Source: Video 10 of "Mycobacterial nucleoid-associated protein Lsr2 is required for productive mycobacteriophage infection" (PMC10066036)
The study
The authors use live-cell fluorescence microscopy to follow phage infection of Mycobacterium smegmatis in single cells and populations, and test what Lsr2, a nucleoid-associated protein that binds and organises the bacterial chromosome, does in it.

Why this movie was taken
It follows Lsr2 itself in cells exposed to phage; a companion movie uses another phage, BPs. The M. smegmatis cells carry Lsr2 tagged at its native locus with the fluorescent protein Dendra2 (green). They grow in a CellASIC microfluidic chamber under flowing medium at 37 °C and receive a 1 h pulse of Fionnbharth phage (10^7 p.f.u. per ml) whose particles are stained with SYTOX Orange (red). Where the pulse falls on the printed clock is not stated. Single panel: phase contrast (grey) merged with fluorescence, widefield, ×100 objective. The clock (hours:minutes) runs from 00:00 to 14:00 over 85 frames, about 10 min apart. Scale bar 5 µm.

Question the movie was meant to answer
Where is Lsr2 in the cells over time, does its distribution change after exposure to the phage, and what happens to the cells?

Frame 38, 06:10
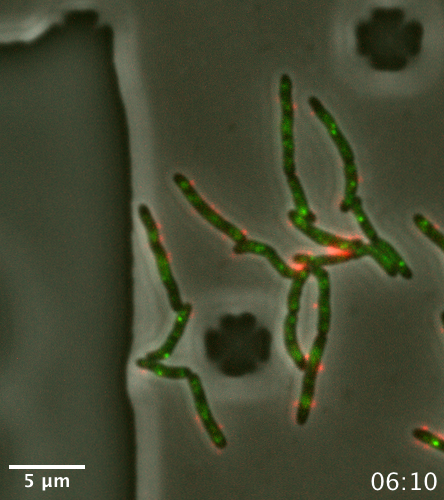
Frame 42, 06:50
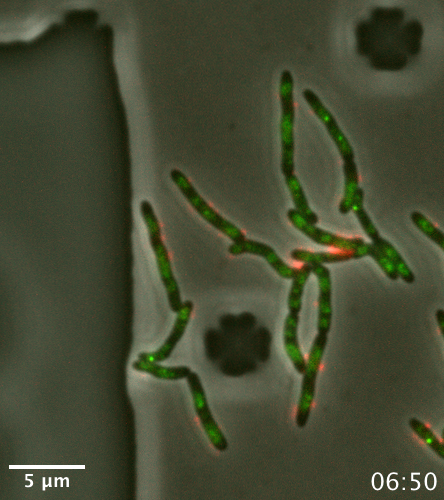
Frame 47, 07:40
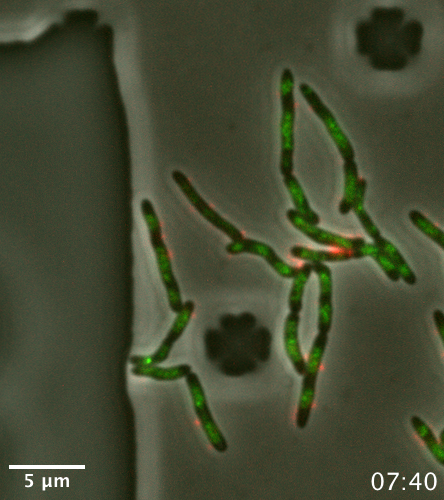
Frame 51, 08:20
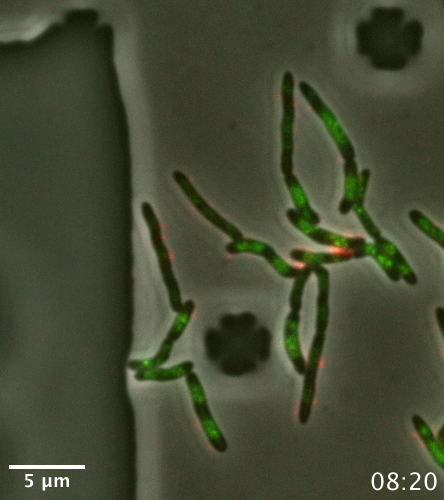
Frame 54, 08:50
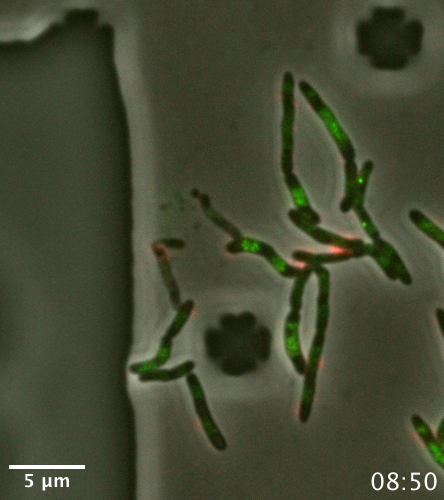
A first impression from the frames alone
A cell inside the lysing cluster keeps compact Lsr2 foci, divides and goes on growing, although its sister cell dies. Seen: this cell keeps a compact focus, segregates it and bends into two segments that keep elongating to the end, while the outer cell of the same rod converts and lyses. The survivors touch ruptured cells yet show no lasting conversion in the hours after lysis. Inference: chance escape, lysogeny, a heritable or transient receptor difference, or shielding by flow and debris. Known: Fionnbharth's parent is temperate, so lysogeny is plausible. Repeated exposure at close range makes pure luck less comfortable, but flow could remove progeny.

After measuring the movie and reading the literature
One short cell outlives its phage-killed sister
In a chamber where phage killed every other bacterium traced, one short cell on which no phage spot could be counted kept its normal Lsr2 spot and kept growing; it was probably never infected, but whether it was infected, resistant or carrying the phage was not tested.

What could not be tested comes first: nothing in this movie shows whether the survivor carries phage DNA, is resistant, or would be sensitive if rechallenged.

What is seen is simple. When Fionnbharth infects M. smegmatis, the Lsr2 spot breaks up and the protein spreads into zones of phage replication, and the cell bursts. Of 16 traced segments, 15 end as ghosts and 1 does not. That one, the short inner cell of the right-hand rod, keeps a peak at least 2.5 times its median at every frame measured, while its sister falls from 6.0 to 1.3 in about 90 minutes and later bursts. The survivor lengthens from about 2.8 to 14.4 µm. Its focus weakens to about half at frames 48-54, then recovers as two separating foci. The first reader's division is premature: in phase it remains one bent body until about frame 83.

Was it missed by phage? No spot could be assigned to it, but 1.5 were expected, so zero has a probability of 0.21. Another segment without a spot was lost, and red spilling from a neighbouring clump could hide a particle. The count fits escape; it does not show it, nor any bias beyond luck.

Video S2 helps by analogy. Two lineages there stay free of the infection reporter and grow among lysed cells; one began as a dark inner cell without recent wall synthesis. The reporter then appears in descendants of both, about 15 hours after the first bursts and 7 hours after the last one in that cluster, and one descendant lyses. So, in these two lineages, survival was not heritable resistance, and long contact with debris did not mean prompt infection. Removal of progeny by flow would explain this but was not measured. S8 shows no survivor, and the BPs movies cannot test it.

Lysogeny looks unlikely because lytic derivatives are named for related experiments, but the legend for this movie gives no genotype. The paper's preference for new wall suggests that a short cell with a buried pole could bind few phages; without a wall label here, this is only a hypothesis.

The source paper partly contains the finding: Fig. 5a shows this survivor unmarked, ED Fig. 5e plots two uninfected wild-type cells, and Methods mention outgrowth of uninfected or resistant cells, although the main text says all cells bound phage. Sensitive survivors beside lysed kin are known for E. coli and T4 (PMC8509860). Verdict: a real survivor, most likely an ordinary escape, and a new case of a known kind.

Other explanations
1) Pure chance escape: included above; cannot be separated from low adsorption (P(0)=0.21).
2) Transient low adsorption because little new wall was exposed: about 15% as a cause beyond chance. For: one dark S2 cell, the paper's adsorption preference. Against: no wall label here, one cell, count not significant.
3) Lysogeny: about 7%. Against: the paper isolates resistant mutants with lytic derivatives, names FionnbharthΔ45Δ47 in ED Fig. 5c, and MalO was placed between homologies flanking genes 45-47. For: this movie's legend says only 'Fionnbharth', so its genotype is unknown.
4) Infection that aborted, or a phage genome that stayed silent: about 7%. For: the focus weakens to about half at f48-54 and recovers. Against: two separating foci explain this.
5) Heritable resistance: about 5%. Against: its sister is infected and lyses; S2 lineages stay sensitive. Not tested in this cell.
6) Tracking or image error: about 1%; the cell is isolated from about f56.

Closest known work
Nearest: PMC10066036 (source, opened): same field in Fig. 5a and 2 uninfected wild-type cells in ED Fig. 5e; it does not, in what I read, follow survivors, their Lsr2 or their descendants.
PMC8509860 (opened, passages): E. coli and T4 in a mother machine; genetically sensitive cells survive near lysed clones and some progeny are later killed; ascribed to low receptor expression, while allowing that a minority never met phage. Same kind of event, with far larger numbers; different host and phage, no Lsr2.
PMC13484751 (opened, abstract only): D29 on M. smegmatis, pole and septum adsorption, heterogeneous infection, 93-97% lysis.
PMC9547521: not opened, search abstract only.
Left as new: one sister pair with opposite Lsr2 outcomes, and delayed reporter expression in 2 S2 lineages.

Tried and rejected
Lack of spots as significant: P(0)=0.21, segment F is a counterexample, red spill reaches 38. Division by mid-movie: not seen in phase until about f83. Kink spot as a phage on the survivor: stays with the sister's base. Duplicate frames: none. Retained focus as an infection test under BPs: foci persist in cells that lyse. Green-mask area as growth rate: mixes brightness with size. Right-edge survivors: ancestry off-frame. Whether S2 survivors bound phage was judged by eye only; per-cell counts were not made.

